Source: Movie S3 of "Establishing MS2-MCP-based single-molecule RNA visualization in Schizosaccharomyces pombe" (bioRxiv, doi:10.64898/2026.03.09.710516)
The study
The authors tag RNAs in Schizosaccharomyces pombe with MS2 stem-loops, which are bound by MS2 coat protein (MCP) fused to a green fluorescent protein, tandem StayGold (tdSG). They compare constitutive promoters of different strengths driving MCP-tdSG, because both the label on RNA and the background from unbound MCP depend on its level.

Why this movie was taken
It tests one promoter, pak1 (shk1). Living cells in both panels express MCP-tdSG with a nuclear localization sequence. Top: cells whose mad2 gene (a spindle checkpoint component) carries a non-fluorescent EGFP tag and 24 MS2 stem-loops in the 3'UTR (mad2-24xMS2). Bottom: control cells without MS2 stem-loops. Green is MCP-tdSG, whether bound to RNA or unbound. The first frame (0 sec) is a greyscale transmitted-light view of the cells; the last is green fluorescence. Widefield, 30 °C, deconvolved; maximum intensity projections of Z-stacks taken every 5 s; printed clock 0 to 250 sec. No scale bar.

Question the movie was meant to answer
How is the green signal distributed within cells over time, and does it differ between cells with and without MS2 stem-loops?

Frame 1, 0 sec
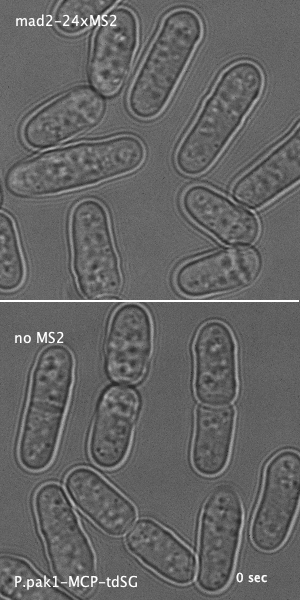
These fission yeast cells are about to report where individual mad2 messages are, through a coat protein that binds RNA. In the upper population, every mad2 transcript should carry 24 MS2 stem-loops in its 3'UTR. Each loop can bind an MCP dimer, so a loaded mRNA should gather enough tdSG to stand out as a spot, first at the gene in the nucleus and, after export, in the cytoplasm. The nuclear localization sequence should draw unbound MCP into the nucleus, keeping the cytoplasm dark enough to see single RNAs. The balance depends on the pak1 promoter: too little MCP leaves loops unfilled, too much raises the background. The control cells have no loops, so they show what MCP does on its own.

For now, transmitted light shows only cell structure, with nothing yet about MCP. Both populations look healthy: smooth-walled rods with granular cytoplasm and lengths spanning the growth cycle. Several are dividing or have just divided. One control cell has a septum across its middle, a neighbouring pair is still joined at the division site, and another pair touches only at rounded ends. The cells thus appear to be cycling normally, and septated ones probably already hold two separate nuclei.

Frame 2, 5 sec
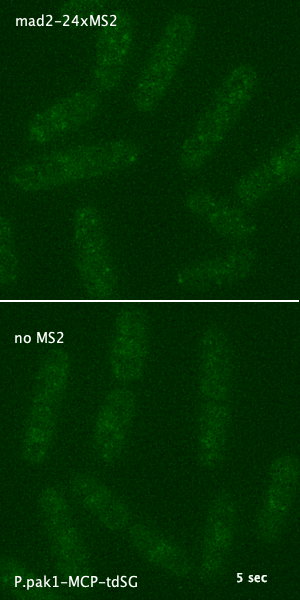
The pak1 promoter appears to produce only a little MCP-tdSG: in this first fluorescence view, both populations glow faintly, and the signal extends along most of each cell. I expected the nuclear localization sequence to leave the cytoplasm clearly darker than the nucleus, but no sharp nucleus stands out. Some control cells have a vague brighter patch near their middle, possibly nuclear MCP. With so little MCP, autofluorescence may also make up part of the cytoplasmic haze.

The mad2-24xMS2 cells look grainier, with a few brighter dots, including ones near cell ends and so probably in the cytoplasm. These are candidates for exported mad2 mRNAs carrying several MCP dimers. The control cells are smoother but also contain faint specks, so noise sharpened by deconvolution could explain many grains. In other work, fission yeast cells hold only a few mad2 mRNAs each, so most of this grain is unlikely to be mad2 RNA. Dots that persist and move between frames would be stronger candidates.

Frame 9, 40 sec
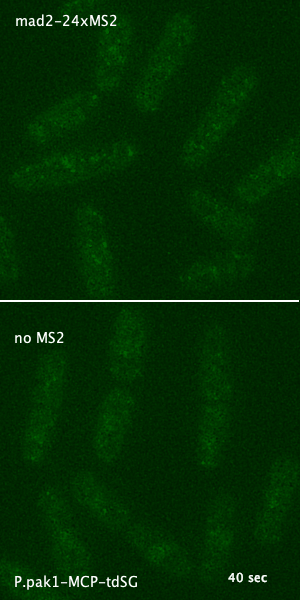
A few dots in the mad2-24xMS2 cells now behave more like single mRNAs carrying MCP-tdSG, because they recur in place. The best case is the tagged cell whose tip touches the short cell beside the long one. Near its middle, one dot recurs from 10 to 40 sec within about a third of a cell width, and a second holds almost still from 25 to 40 sec. Both lie beside the dim centre of the cell, so they could be slow cytoplasmic mRNAs or RNA at or near the nucleus. In the long cell, a dot holds its place near one tip from 5 to 10 sec. Dots then appear toward the side of the same end up to 35 sec, and one is near the tip again at 40.

Free diffusion could carry an mRNA-protein particle a micrometre or more in 5 sec, so reappearing dots need not be one molecule. Gaps could reflect motion blur or partly filled loops rather than RNA decay.

The control cells carry fewer and dimmer specks. One septated control cell, however, has a grain that recurs from 20 to 30 sec inside the soft bright patch of one half, probably its nucleus. With no loops to bind, unbound MCP or noise must make it, so recurrence within that patch is not proof of RNA. The diffuse glow has already lost almost a tenth of its strength in both populations.

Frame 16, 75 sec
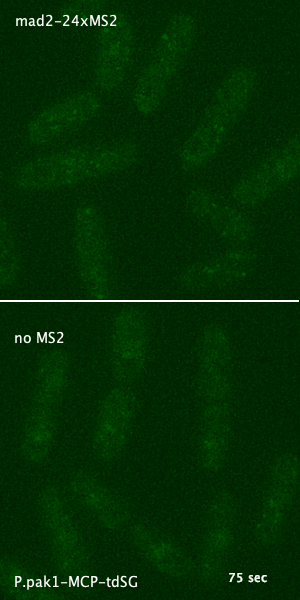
Some mad2-24xMS2 dots persist across successive images, which strengthens the case that they are single mRNAs loaded with MCP-tdSG. In the long cell, a dot recurs on the same stretch of one side from 50 to 70 sec, shifting by only a fraction of the cell width, and is no longer distinct at 75. In the shorter cell beside it, a dot stays close to one place from 60 to 75 sec, fading by the end. In the cell that touches this one's tip, the nearly still dot seen since 25 sec recurs in place until 55 sec. Such slow wandering suits an mRNA held back by its protein coat, ribosomes or a crowded cytoplasm. A dot over an unseen nucleus could instead be the mad2 gene being transcribed.

Fading probably reflects motion, shifting focus or too few MCP dimers per mRNA, since untagged mad2 mRNA has a half-life of about 8 min [PMC9340482].

Some control cells also keep a lasting bright grain, but only inside their soft mid-cell patch: one does so from 45 to 75 sec, and the septated cell repeatedly. This is most simply unbound MCP gathered in the nucleus by its localization sequence. The tagged cells differ in having recurring dots away from any such patch. The glow is now about a sixth weaker than at 5 sec in both populations.

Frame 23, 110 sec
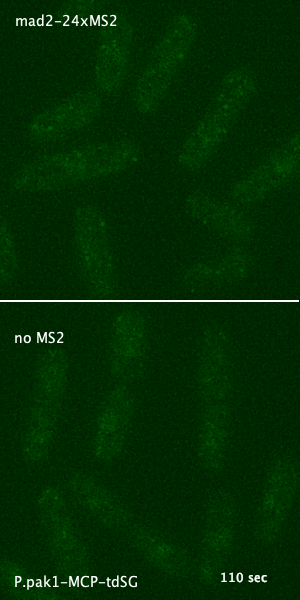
Several mad2-24xMS2 cells show discrete dots at once at 105 sec, about one to a few per cell. In other work, fission yeast holds on average 3 to 4 mad2 mRNAs per cell [PMC9340482], so the count fits single MCP-loaded mRNAs, though some dots must be noise. Many look dimmer at 110, but they have not been lost together: measured against the surrounding haze, the nine tagged cells carry about 24 dots at 105 and 25 at 110. The movie file limits how bright a dot can appear in some images, in both separately imaged populations alike, so a shared dimming is not mRNA decay and need not be focus. At 90 sec, dots are weak in all tagged cells at once, and the same limit is lowest then.

In the long cell, a dot lies near one tip at 95 and 100 sec, slightly closer to the edge at 105 and in the same place at 110. If this is one molecule, it is a cytoplasmic mRNA, far from the usual mid-cell nucleus and moving slowly, perhaps hindered by ribosomes or crowding near the cortex.

The control cells have fewer specks, mostly dimmer, which strengthens the case that the dots need the stem-loops. The diffuse glow has faded smoothly by about a fifth since 5 sec in both populations, as bleaching would do.

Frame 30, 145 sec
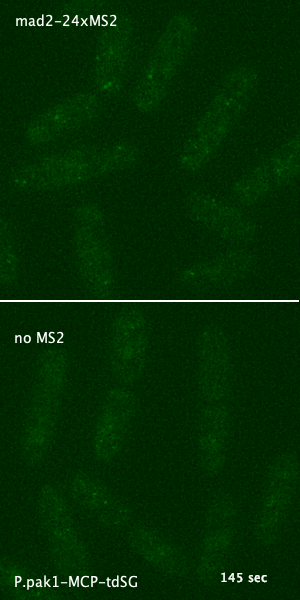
MCP-tdSG continues to mark a few particles in the mad2-24xMS2 cells, most likely single mRNAs, some of which may stay in one part of the cell for tens of seconds. In the long cell, the dot near one tip is still there at 115 sec and lies slightly inward, fainter, at 120, so a particle has probably lingered at that end since 95 sec. Another tagged cell, whose tip touches the short cell, shows dots near that end at 130 and 140 sec and a close pair there at 145. The pair could be two mRNAs, or one that moved while the Z-stack was being taken and was projected twice.

Dots stand out in several tagged cells together at 115 and 145 sec and are weaker between. Control specks brighten at the same times although those cells were imaged separately. The shared changes therefore come from how bright dots are rendered in each image, not from mRNA synthesis, decay or focus.

The control contrast is not absolute: one control cell has a small cluster of specks at 145 sec, so single-frame dots alone are not proof of RNA. The diffuse MCP glow keeps fading in both populations and has lost about a quarter since 5 sec.

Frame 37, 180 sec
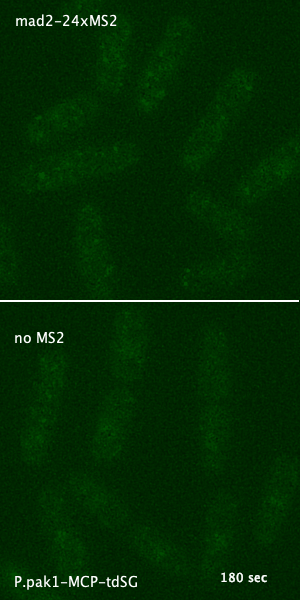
A few MCP-loaded particles, probably single mad2 mRNAs, stay near one end of their cell while shifting within it. In the tagged cell that held the close pair at 145 sec, dots lie a little apart at the same end at 150, return as a small group at 160, and leave one near the edge at 175, with none distinct by 180. Repeated signal in one region suggests confined motion, though I cannot link each dot to one molecule. In the long cell lying nearly crosswise, a dot keeps its place near one end from 165 to 175 sec; a fainter one lies further inward at 180, either the same mRNA after a faster step or another.

One control cell again has a faint grain that recurs at one spot, from 150 to 170 sec, within the soft patch at its middle, probably its nucleus. Recurring dots near a cell end, well away from such a patch, remain the feature that marks the tagged cells.

The diffuse glow has lost about 30% since 5 sec, smoothly and equally in both populations, so it is probably bleaching. StayGold is unusually photostable [PMC9287174], so fading autofluorescence may contribute. A loss this gradual cannot explain dots that come and go within 5 to 10 sec.

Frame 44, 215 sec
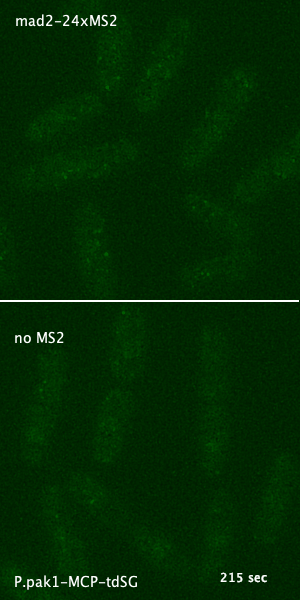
The mad2-24xMS2 cells keep showing a few MCP-loaded particles, probably mRNAs that linger in one region and sometimes move faster. In the tagged cell with one end facing the side of the long, nearly crosswise cell, a dot lies near that end from 190 to 200 sec and is sharpest at 205, slightly inward, suggesting slow, hindered motion. It is no longer distinct at 210. At 215, several dots appear nearer mid-cell; one could be the same mRNA after a fast step, but not all, so other messages probably came into view. In the cell whose tip touches the short cell, a dot holds one place near that end from 200 to 215 sec, moving only about a tenth of a cell width; this is the steadiest dot of the interval. The crosswise cell has a close pair along one side at 205 and a dot a fraction of a cell width away at 215, again fitting confined particles.

Single specks appear in the control cells too, including several at 215 sec, but none holds its place for several frames here. Isolated dots therefore remain weak evidence of RNA. The diffuse glow keeps fading and is about a third weaker than at 5 sec in both populations.

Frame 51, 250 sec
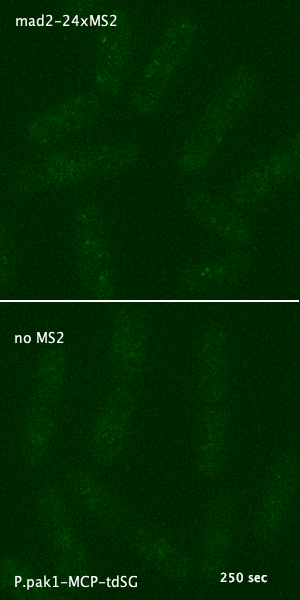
MCP-tdSG marks mad2-24xMS2 particles to the end of the movie, and some examples suggest mRNAs confined to one region. In one of the two short tagged cells that converge at one end, dots recur within a small area toward the free end at 220, 230 and 240 sec, are barely visible at 245, and reappear as a bright pair at 250. Probably the same few messages drift in and out of detection, though replacements cannot be excluded. In the cell whose tip touches another short cell, a dot stays at one side from 225 to 245 sec, shifting by only about a tenth of a cell width.

In the tagged cell facing the crosswise cell, a sharp dot at 220 gives way to two close together at 245, then several strung along the cell at 250. That is too fast for new synthesis alone, so movement or better detection is likelier.

The control cells show only scattered specks and soft mid-cell brightening. The haze ends about 40% weaker than at 5 sec in both populations, which fits bleaching, and the dots are still visible over it. Together, the frames suggest that the pak1 promoter supplies enough MCP for stem-loop-dependent dots, but these remain close to the detection limit, over a dim haze with at most weak nuclear enrichment.

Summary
In mad2-24xMS2 cells, each mad2 mRNA should gather MCP-tdSG dimers on its stem-loops, while the nuclear localization sequence draws unbound MCP into the nucleus. Both populations look healthy and growing at 0 sec, some control cells being septated or freshly divided. From 5 sec, both carry only a faint haze along most of the cell, suggesting that the pak1 promoter makes little MCP; autofluorescence may contribute. The haze then fades smoothly by about 40% over 250 sec, equally in both populations, which fits bleaching rather than focus drift. Tagged cells add a few dots, probably single mRNAs. Most are lost within 5 to 10 sec, but some recur in one region: in the cell touching the short cell's tip at 10–55, 200–215 and 225–245 sec, and in the long cell along its side at 50–70 and near its tip at 95–120. Dots brightening together in several cells (105, 115, 145 sec) are not a biological event: control specks, imaged separately, vary at the same times, because the file limits brightness differently from image to image.

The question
The movie answers yes, with limits. In both populations the signal is mostly a dim, diffuse haze without a sharply bounded nucleus. Averaged over time, nine of ten control cells show a soft mid-cell patch about 1.5 to 1.8 times the rest of the cell, consistent with weak nuclear MCP. Tagged cells add discrete dots: for the brightest, 320 detections in nine cells over the movie against 49 in ten control cells, about six times as many per cell area. Many control specks, including most that recur in place, lie in the mid-cell patch, while tagged cells have recurring dots elsewhere. This supports stem-loop-dependent labelling of mRNA close to the detection limit. The dot number fits the average of 3 to 4 mad2 mRNAs per cell found in fixed cells [PMC9340482]. The movie does not show how many mRNAs are missed, or whether a given dot is nuclear or cytoplasmic.

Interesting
1. The mid-cell patch is weaker in tagged cells: the median contrast is about 1.3, against 1.5 in controls, although two tagged cells match the controls. The companion movies with other promoters lean the same way. Exported mRNAs might carry MCP out of the nucleus. However, the difference is no smaller with the cdc2 promoter, where MCP is more abundant and such depletion should matter less, so differences between strains or fields are possible. Low to moderate confidence; test with a nuclear marker in many cells of both strains, and with tagged genes of different mRNA abundance.

2. Some particles linger. Away from the mid-cell patch, tagged dots return to the same place in at least three of five successive images about twice as often as chance predicts. Ribosomes, crowding or anchoring could hold mad2 mRNA back. Moderate confidence for lingering, low for cause, since different molecules may replace one another. Test by faster tracking, with puromycin to release ribosomes.

3. Close pairs recur, as in the short cell at 250 sec. They could be neighbouring mRNAs, one mRNA that moved during the Z-stack, or, if over the nucleus, transcription at sister copies of mad2. Low confidence; test by single-plane imaging with a labelled mad2 locus, and by smFISH.

